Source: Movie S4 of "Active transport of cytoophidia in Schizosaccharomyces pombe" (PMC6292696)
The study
Cytoophidia are micrometre-sized filamentous structures, without a membrane, formed by the metabolic enzyme CTP synthase (CTPS). The authors film them in single living Schizosaccharomyces pombe cells and track their position, in control cells, after drugs that disrupt microtubules or actin filaments, and after deleting a motor protein gene.

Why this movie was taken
It is the motor gene deletion condition. The cell is myo52Δ: it lacks the gene for Myo52, a class V myosin known to be involved in delivering vesicles and organelles. CTPS is fused to YFP and expressed from its own promoter, so the bright signal (shown in grey) reports CTPS and the cytoophidium. Single panel, one fixed focal plane, 32°C. Images were acquired about every 0.26 s for 5 min, but the movie keeps fewer frames, about 2.6 s apart; the clock in seconds is printed in the frames. The scale bar is not labelled in the movie; it is probably 2 µm, as in the matching figure. Movie identified from the file number.

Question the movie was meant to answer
How does the cytoophidium behave over 5 min in a cell without Myo52?

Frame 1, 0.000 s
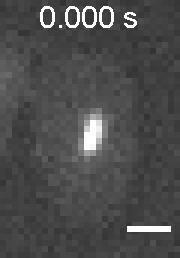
This fission yeast cell has gathered much of its CTP synthase, the enzyme that makes CTP from UTP for nucleic acid and phospholipid synthesis, into one compact cytoophidium. CTPS tetramers are known from other work to stack into filaments, which bundle into a body large enough to see by light microscopy, with no membrane around it. Here CTPS-YFP marks a single short rod, about 1.5 µm long if the bar is 2 µm, well inside the cell. The faint haze around it probably includes unassembled CTPS as well as autofluorescence, and its outline suggests that the rod lies roughly along the cell's long axis. Fission yeast can hold cytoophidia in both cytoplasm and nucleus; without a nuclear marker, this one cannot be assigned to either.

A body this large should diffuse slowly in crowded cytoplasm, so sustained travel would suggest active help. In normal cells, Myo52 walks along formin-built actin cables, carrying vesicles and other cargo toward growing tips and the division site. Deleting it asks whether the cytoophidium also depends on that transport, directly as cargo or indirectly through stirred cytoplasm. The rod has clearly assembled without Myo52, so the motor is not essential for its formation; its mobility cannot be judged from one frame.

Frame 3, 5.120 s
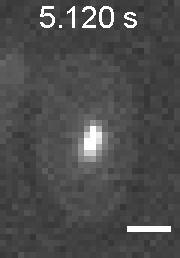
The cytoophidium shifts slightly in this cell without Myo52. Over 5 s, the CTPS-YFP rod moves about 0.3 µm lengthwise, if the bar is 2 µm, toward the narrower end of the cell, in two small steps the same way, with almost no sideways shift. It stays in one piece and keeps nearly the same orientation. Its bright core looks slightly shorter, but the change is too small to separate from a slight tilt out of the focal plane, so it is not evidence that filaments are disassembling.

That averages about 0.06 µm/s, far below the roughly 1.2 µm/s at which Myo52 carries its cargo toward fission yeast tips (PMC3386988). The cell's faint outline stays put, so the rod has moved within the cell. Thermal jostling in crowded cytoplasm, or in the nucleus, could probably produce such a step, as could a push from neighbouring organelles. Two steps in one direction cannot separate random wandering from slow directed motion.

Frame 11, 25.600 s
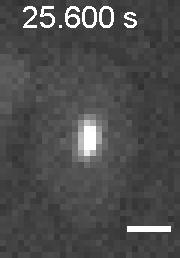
The cytoophidium stops advancing and stays almost in place for the next 20 s, so its earlier lengthwise shift now looks more like a brief nudge than the start of directed travel. The CTPS-YFP rod remains within about one pixel (roughly 0.25 µm if the bar is 2 µm) of its earlier position. Its slight tilt lessens by about 15 s, partly returns near 23 s and is small again at the end, a wobble too close to the pixel limit to count as a lasting rotation.

Cargo carried steadily at 0.5 µm/s would have covered about 10 µm in this time. The near-standstill probably reflects a large polymer bundle hemmed in by crowded surroundings, or tethered to something unlabelled; this trace cannot separate these. It fits a loss of Myo52-dependent movement, but a cytoophidium in a normal cell might also pause this long, so the cause needs the control. The rod stays whole, with no sign of disassembly.

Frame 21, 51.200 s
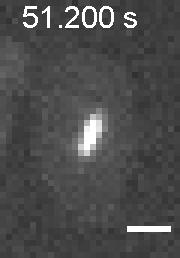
The cytoophidium now turns without travelling. From about 33 s the CTPS-YFP rod tilts progressively, by 41 s reaching an angle some 12–15° from its earlier orientation, and the tilt holds for the last 10 s, so unlike the earlier wobble it is a real rotation. Its two ends swing in opposite directions while its middle stays within about 0.3 µm, if the bar is 2 µm.

Turning about its middle argues against the rod being rigidly clamped or held firmly by one end; a loose or central attachment remains possible. Thermal rotation of a micrometre-long rod in a crowded, viscous interior could probably produce this slow swing, as could a nudge from a neighbouring organelle, so no motor need be involved. The rod also looks narrower and slightly longer, more likely because it has levelled into the focal plane than because CTPS filaments have been added. Without Myo52, then, the body can still reorient, but it has shown no sustained travel.

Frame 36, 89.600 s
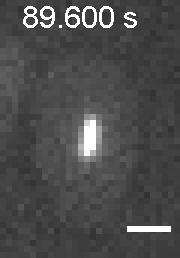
The cytoophidium swings back the way it came, so its earlier turn was part of a slow rocking rather than rotation in one sense. From 51 to about 72 s the CTPS-YFP rod loses most of its tilt, and after a nearly steady stretch it ends close to the cell's long axis. The end that had leaned out moves back by roughly 0.2 µm (if the bar is 2 µm), the other end a little less. The middle slides about 0.1 µm toward the broader end of the cell and then about 0.2 µm the other way, with no net travel.

A free rod this size in water should turn this far in well under a second, so its surroundings must strongly resist rotation. Random motion in a crowded or cramped space could probably produce the reversal, but so could a soft tether or flanking organelles pushing the rod back; one swing each way cannot separate these. After 90 s without Myo52, the cytoophidium remains whole and can reorient, but still shows no sustained travel.

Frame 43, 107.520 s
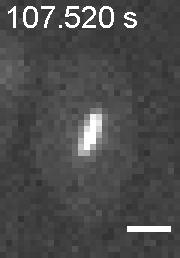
The cytoophidium leans away from the cell's long axis again, so its slow rocking continues. The CTPS-YFP rod holds nearly steady until about 95 s, begins to tilt near 97 s and has turned roughly 10–13° by the end. One end swings sideways by about 0.25 µm (if the bar is 2 µm) while the other moves less, the opposite way. The whole rod also slips about 0.2 µm lengthwise, toward the swinging end, too little to count as transport.

A second swing after a quiet stretch fits intermittent jostling in a confined space better than steady turning by a motor. Thermal motion probably contributes, but other forces remain without Myo52. Microtubules can push on organelles, including the nucleus if the rod lies inside it. The second class V myosin, Myo51, should still be present, although it has no known natural cargo (PMC8015250). None of these is visible here. The rod keeps its width as it tilts, so nothing suggests filament loss.

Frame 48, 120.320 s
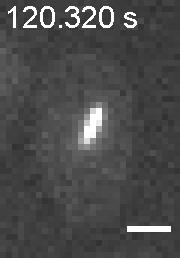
The cytoophidium holds its lean for about 8 s, then makes a brief lengthwise jump toward the broader end of the cell. The CTPS-YFP rod barely moves until 115 s. At about 118 s its bright core shortens and the end nearer the narrow cell tip becomes dimmer and broader, but by 120 s it is crisp again and about 0.3 µm further along its axis (if the bar is 2 µm), with nearly the same tilt.

The blurred end probably tipped briefly out of the focal plane, or the rod moved during the exposure. Recovery within one 2.6 s interval makes loss and reassembly of CTPS filaments an unlikely explanation, and supports the earlier reading that changes in apparent width come from focus.

The cell outline does not shift with it, so the rod itself moved. Stillness followed by a sudden small shift fits a rod jostled within its surroundings, by thermal motion or a passing push. One step that ends here gives no evidence of sustained motor transport.

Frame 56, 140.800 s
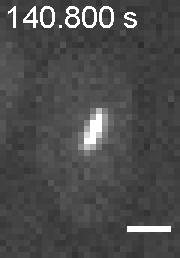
The cytoophidium goes on moving toward the broader end of the cell, pauses, and slides back. The CTPS-YFP rod advances about 0.15 µm more by 123 s (if the bar is 2 µm), which puts it about 0.45 µm from its place before the jump at 118 s, and it stays out there until about 133 s. It then returns about 0.4 µm in steps between 133 and 141 s, almost undoing both the jump and the later advance. Its lean eases slightly while it is out and is back near its starting value at the end, too small a change to call another swing.

The cell outline stays still throughout, so this is movement inside the cell. A shift that is held for about 10 s and then reverses favours local jostling over directed travel to a tip. The return probably reflects elastic, crowded surroundings or a soft tether, although a chance push in the other direction would look the same. The rod remains whole, so CTPS assembly persists without Myo52; whether the motor's absence explains the limited travel still depends on the control.

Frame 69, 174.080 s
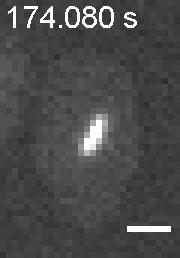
The cytoophidium creeps slowly along the cell toward its narrower end, with no abrupt step. Over these 33 s the CTPS-YFP rod moves only about 0.2 µm (if the bar is 2 µm), spread over the whole interval, while its lean increases by about 4–5° by 164 s and stays there. The cell outline does not move with it. The creep continues in the direction of the slide that preceded it, so any confinement or tether must allow some slack.

A free rod this size in water would probably wander several micrometres in 30 s by diffusion alone, so even passive motion is strongly held back here. Crowding is a likely cause, with hindrance by organelles or a loose attachment also possible. Weak, occasional nudges still need no motor. The rod remains whole, with no visible loss of assembled CTPS.

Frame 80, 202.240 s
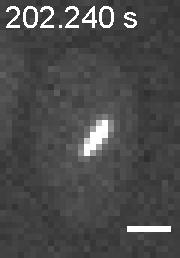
The cytoophidium leans further from the cell's long axis and keeps most of that lean, while its net displacement over these 28 s is only about 0.15 µm (if the bar is 2 µm). The CTPS-YFP rod turns about 5–7° by 182 s, then fluctuates by a few degrees around the new angle and is leaning about 9° more than at the start by 202 s. Lengthwise it slips about 0.1 µm by 184 s, goes back a little more than that by 189 s, stays there until 200 s and shifts again at 202 s.

Moving out, back and out again over nearly the same short distance strengthens the case for passive jostling within a confined space or on a slack tether, rather than slow progress toward a cell tip. The lean, in contrast, builds up in one sense, which suggests that the surroundings let the rod settle at a new angle. Thermal motion or pushes from neighbouring structures could supply the force. The rod stays whole, so its assembled CTPS still appears stable without Myo52.

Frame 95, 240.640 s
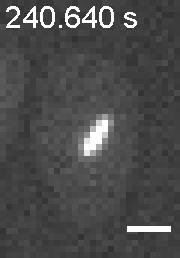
The cytoophidium holds its strong lean through these 38 s and again goes nowhere. The CTPS-YFP rod stays at about 30–40° from the cell's long axis, leans most near 220 s, at nearly 40°, and has eased to about 32° by the end. Its middle wanders within about 0.3 µm (if the bar is 2 µm): it drifts toward the narrower end of the cell by 207 s, slips back past its starting place near 233 s and ends almost where it began.

A lean held for over 30 s suggests that the rod can rest at more than one angle, probably because crowded contents or neighbouring structures hold it until another small push arrives; a loose attachment would look similar. The cell outline stays still, so the slips are movements of the rod within the cell. After four minutes without Myo52, the rod remains whole and there is still no sustained travel, although the contribution of the missing motor can only be judged against control cells.

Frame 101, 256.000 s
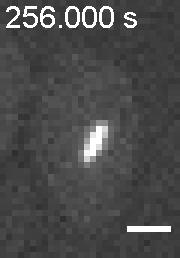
The cytoophidium gives up part of the strong lean it had held for about a minute, then slips lengthwise, so that angle was only a temporary resting position. Between 240 and 248 s the CTPS-YFP rod turns about 9° back toward the cell's long axis. The end that had leaned out moves inward by about 0.2 µm (if the bar is 2 µm), while the other end hardly shifts sideways. By 253 s the whole rod has slid about 0.2 µm lengthwise, away from the end that swung and toward the narrower end of the cell, and it stays there at 256 s.

Swinging mostly at one end could suggest that the other is attached or wedged, but the slide that follows, in a cell that itself stays in place, argues against a firm anchor there. Turning and sliding at different moments probably reflect separate small pushes or thermal motion within a crowded space. The rod stays whole, still without sustained travel.

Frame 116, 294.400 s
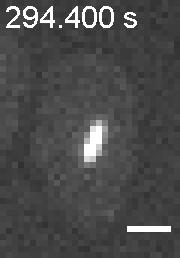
The cytoophidium stays almost in place for another 38 s and settles closer to the cell's long axis, continuing the easing of its lean that began before 256 s. The CTPS-YFP rod first slides a further 0.1 µm toward the narrower end of the cell (if the bar is 2 µm), its furthest point that way, by 261 s. It keeps its angle until about 269 s, is about 5° straighter by 271–276 s and a little straighter still at the end. It slips back about 0.2 µm by 282 s and regains part of that by 294 s, while the cell outline stays still.

Over nearly 5 min without Myo52, the rod has rocked and slid locally but never travelled steadily toward a cell tip. In the study's control movie a rod ranges over almost 4 µm along its cell in the same time, so the limited travel here fits a loss of motor-driven movement. That loss could be direct, or indirect: cells lacking Myo52 also have curled and bundled actin cables (PMC8015250). What remains fits passive jostling of a large polymer bundle held back by crowding, flanking organelles or a slack tether. The rod remains whole, so maintaining the CTPS assembly over this period does not require Myo52.

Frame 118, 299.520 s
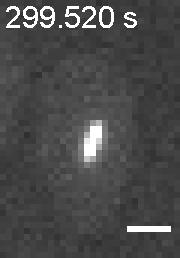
The cytoophidium does not visibly move in these last 5 s. The CTPS-YFP rod keeps its angle and length, and its middle shifts by less than 0.1 µm (if the bar is 2 µm), no more than its usual flicker. The cell without Myo52 thus ends the 5 min as it spent most of it, with the enzyme bundle resting between small pushes.

Both rocking and sliding stayed local, so the rod is probably held back by crowding, neighbouring organelles or a loose attachment, while thermal motion and other cellular forces jostle it. The missing motor probably contributes, given how much further the rod in the study's control movie travels, but this one cell cannot show how much.

The rod's core is saturated, so its steady brightness shows that the assembly persists, but could hide modest gain, loss or exchange of CTPS.

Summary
Fission yeast CTP synthase makes CTP, and from other work its tetramers stack into filaments that bundle into a cytoophidium without a membrane. In this myo52Δ cell, CTPS-YFP marks one such rod, about 1.5 µm long if the bar is 2 µm. It stays whole for 5 min, so neither its presence nor its persistence requires Myo52. The cell is short and broad, in line with the stubby shape known for this mutant (PMC8015250).

The rod rocks and slides locally. It shifts lengthwise by 5 s, rests until about 33 s, tilts by 41–51 s and swings back by about 90 s. It leans again by 107 s. Its clearest excursion starts with a jump at about 118–120 s: it moves about 0.45 µm toward the broader cell end, stays until about 133 s and is nearly back by 141 s. Its lean builds from about 177 s, peaks near 40° at 220 s and eases after 240 s, while it slides toward the narrower end until 261 s. It ends about 0.3 µm from its starting place, its middle having ranged over about 1 µm along the cell and under 0.5 µm across it. The cell itself stays still.

Long rests, small steps and reversals suggest thermal motion and passing pushes acting on a large bundle held back by crowding, neighbouring organelles or a slack tether. None of these is labelled.

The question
Without Myo52, the cytoophidium remains intact and moves little: it rocks through roughly 30° and makes slips of a few tenths of a micrometre, with no sustained run to a cell tip. The frames at 31, 125, 220 and 261 s show the extremes: nearly upright, furthest toward the broader end, most tilted, and furthest toward the narrower end.

The study's other movies give a comparison, one cell each. The control rod ranges over about 3.9 µm along its cell, and the rod in the microtubule-drug cell over about 5.2 µm, against about 1.1 µm here and 0.7 µm after actin disruption. Over 31 s the typical displacement is about 0.9 µm in the control and 0.26 µm here. Low mobility in this cell therefore resembles loss of actin more than loss of microtubules, and fits a role for Myo52; a later review credits Myo52 with the active transport of cytoophidia (PMC11432437). Pausing alone proves little, because the control rod also stays within 0.4 µm for 20 s about a quarter of the time.

This movie does not show that Myo52 carries the rod. The motor might instead agitate its surroundings, and myo52Δ cells have curled, bundled actin cables (PMC8015250), which could hinder other transport. A single cell in one focal plane cannot settle this; tracks from many cells are needed.

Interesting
First, the rod holds a lean for tens of seconds, then changes (about 177–240 s, then easing). Its surroundings may offer several resting positions, or a loose tether may have slack. The lean changes are fairly certain; the cause is a guess. Label the nuclear envelope, endoplasmic reticulum and vacuoles, and compare rod angle with their movements.

Second, the slips run mostly lengthwise: over 31 s, about 0.25 µm along the rod and 0.1 µm across it. A rod meets less drag along its axis, or may lie in a narrow corridor. The control rod moves sideways about as little, so the difference from control lies almost entirely in lengthwise movement. The measured bias is fairly certain; its cause is not. Track many rods in 3D at finer sampling, and compare nuclear with cytoplasmic ones.

Third, the assembly persists with a steadily bright core. It could be a stable enzyme store or exchange subunits continuously; the saturated signal cannot tell. Persistence is certain, turnover unknown. Photobleach half the rod at unsaturated exposure and measure recovery with and without Myo52.

